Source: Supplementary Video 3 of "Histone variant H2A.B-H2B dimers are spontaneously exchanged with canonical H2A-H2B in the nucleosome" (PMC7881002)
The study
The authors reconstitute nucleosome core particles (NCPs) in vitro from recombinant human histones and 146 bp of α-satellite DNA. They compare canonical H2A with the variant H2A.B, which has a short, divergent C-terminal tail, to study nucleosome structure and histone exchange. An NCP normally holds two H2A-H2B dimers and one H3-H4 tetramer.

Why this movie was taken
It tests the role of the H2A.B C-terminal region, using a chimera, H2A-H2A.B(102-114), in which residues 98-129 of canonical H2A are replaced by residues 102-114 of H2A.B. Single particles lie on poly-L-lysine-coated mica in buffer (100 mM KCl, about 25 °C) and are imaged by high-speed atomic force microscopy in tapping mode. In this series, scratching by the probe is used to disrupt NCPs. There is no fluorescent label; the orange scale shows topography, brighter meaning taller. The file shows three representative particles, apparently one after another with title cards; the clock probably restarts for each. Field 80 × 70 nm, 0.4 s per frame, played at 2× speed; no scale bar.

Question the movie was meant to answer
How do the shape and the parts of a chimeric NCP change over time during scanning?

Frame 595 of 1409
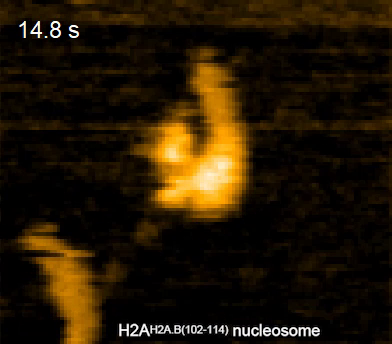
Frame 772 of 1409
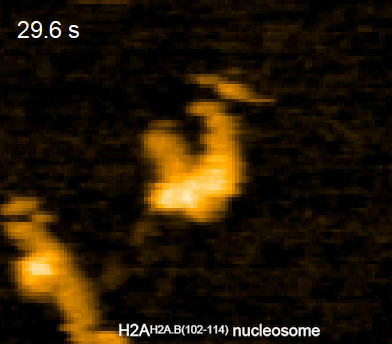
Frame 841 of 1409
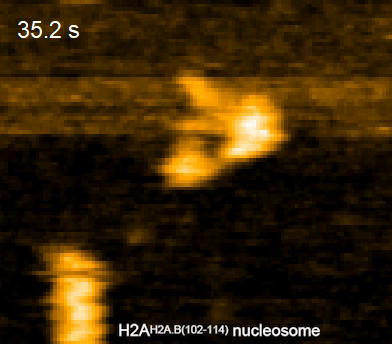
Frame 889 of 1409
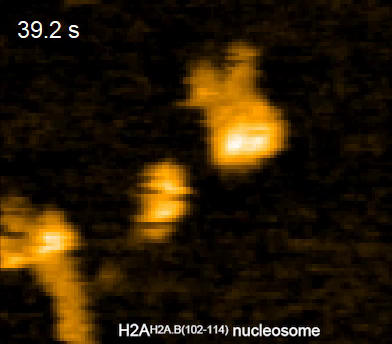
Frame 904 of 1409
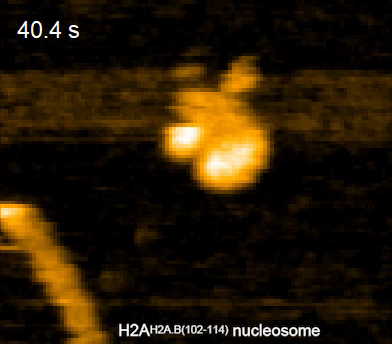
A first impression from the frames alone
A detached histone body leaves one chimeric nucleosome and is captured by neighbouring DNA. Seen (scan-by-scan notes): a tall globule about 8 nm across is on the short arm at 19.6 s, free beyond it at 20.0 s, at the neighbour's DNA end at 20.4 s and on that DNA from 20.8 s. The neighbour's visible DNA is low at 18.8 s and carries a tall body at 22.0 s, and the donor's summed height falls by about one globule. Known: H2A-H2B binds DNA by charge, and exchange is usually described as loss to solution or a chaperone. Inference: this looks like two-step intermolecular transfer by release and surface capture, which would be a histone exchange path without a chaperone. The probe may have pushed the body, and its identity is unlabelled.

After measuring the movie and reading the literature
A histone-sized lump passes between two DNA molecules
In one of the nine nucleosomes shown in three movies, while an AFM probe was scanning, a lump left one DNA, lay free for one scan, and a lump appeared on the neighbouring DNA in the next scan, but whether the probe caused it was not tested.

The movement is real but it is one event, in one of nine particles shown in three movies, and its cause is untested: there is no low-force control, label, recorded scan direction or added acceptor DNA.

In the second chimeric particle I measured volumes in 117 unique scans. At 19.6 s a globule sits on the donor's short arm; at 20.0 s a body about 7-9 nm wide lies alone beyond it; at 20.4 s a tall body is on the tip of the neighbouring DNA and stays on that DNA. The donor's best change point is 20.0 s, with a mean loss of 92 units against about 100 for the free body. The neighbour shows no tall signal in 27 of 27 earlier scans and shows it in 50 of 52 later ones. The same measure detects an earlier body on that neighbour in 9 of 12 scans, so its zeros are meaningful.

Several measurements are less tidy. The donor loss is about 2.5 single-scan SDs, and the scan at 20.4 s is still high. The neighbour's gain exceeds one body. The donor briefly grew at 4.8-6.0 s, just after the neighbour lost its first body. Bodies come off and rebind repeatedly here, so the event looks like one step in promiscuous shuffling, not a directed hand-over. That the free and captured body are the same is an inference, about 80%; no arrivals in 27 scans still allows coincidence up to about 11%.

The probe probably helped. Scratching is how these particles are disrupted, and the release step runs along the image line. The later steps do not, and already-free bodies in particles 1 and 3 show no bias in 20 steps; Video 2 leans weakly along the line, with poor linking. Neither tests the release itself. No dimer was seen to be replaced, and the acceptor is not known to be a nucleosome, so this is not shown to be exchange.

I found no other assignable case, though the other movies were searched less closely. The paper reports release, open forms and exchange with free dimer; its AFM figures and Supplementary Fig. 6 do not show this event. Dimer exchange between nucleosomes is known from smFRET, and rebinding to the same DNA from HS-AFM. What remains is a single visible path between two molecules: a new case of a known kind. Counting transfers of a tagged dimer to added bare DNA at graded force would decide it.

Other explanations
1. Two different bodies: the donor's left and another, perhaps the neighbour's own, returned. For: roaming bodies at 8.8 and 15.2 s; bodies arrive again at 26.8-28.0 s; neighbour gain above one body. Against: 0 arrivals in 27 scans, then one in the very next scan about 12 nm from the free body. Zero in 27 allows up to about 0.11 arrivals per scan (95%), so coincidence is up to about 11% from this alone. About 15-20%.
2. Probe dragged the body off: evidence above. Compatible with transfer. About 60-65% for release, about 25% for capture too.
3. Visitor body: the donor lost something it had earlier received. Against an arrival at 17.2 s: gain only +20 (p = 0.24). A visit at 4.8-6.0 s is hinted by a raised volume that did not last; the drop after 20 s goes below the 0-4.4 s level (585 to about 480-520). About 10%.
4. Imaging or display artefact. Against: unique scans, row background removed, positive control. Under 3%.
5. DNA fold at the neighbour's tip. Against: peak 182-250 against about 120-135 for DNA, and tall in 50 of 52 scans. About 3%.

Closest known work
Nearest: PMC10406861 (opened in passages): spontaneous H2A-H2B exchange between nucleosomes in solution by three-colour smFRET, about 21 s at 70 uM; model is collision, with partly unwrapped DNA as chaperone. Same: dimers pass between molecules without a chaperone. Differs: ensemble of endpoints, no surface, no path.
PMC10823521 (opened in passages): HS-AFM; a dimer that left the core can rebind DNA before gliding away, or slide back on the same DNA; neighbours deliberately avoided. Same: method, detachment and rebinding. Differs: same molecule.
PMC7881002: source, opened.
Abstracts only: PMC12264295, PMC3863819, PMC10287947.
Left as new: one visible path of a lump from one DNA to another, n = 1, under the probe.

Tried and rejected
Visitor arriving at 17.2 s: not supported, gain +20 units. Whole-neighbour volume as capture measure: confounded by DNA in view, replaced by tall excess. First step-direction test: contaminated by title-card letters, redone; Video 2 part still has false links up to 59 nm. Return transfer at 30.0-30.4 s: not counted, donor volume does not stay raised. Neighbour-to-donor visit at 4.8-6.0 s: left open.

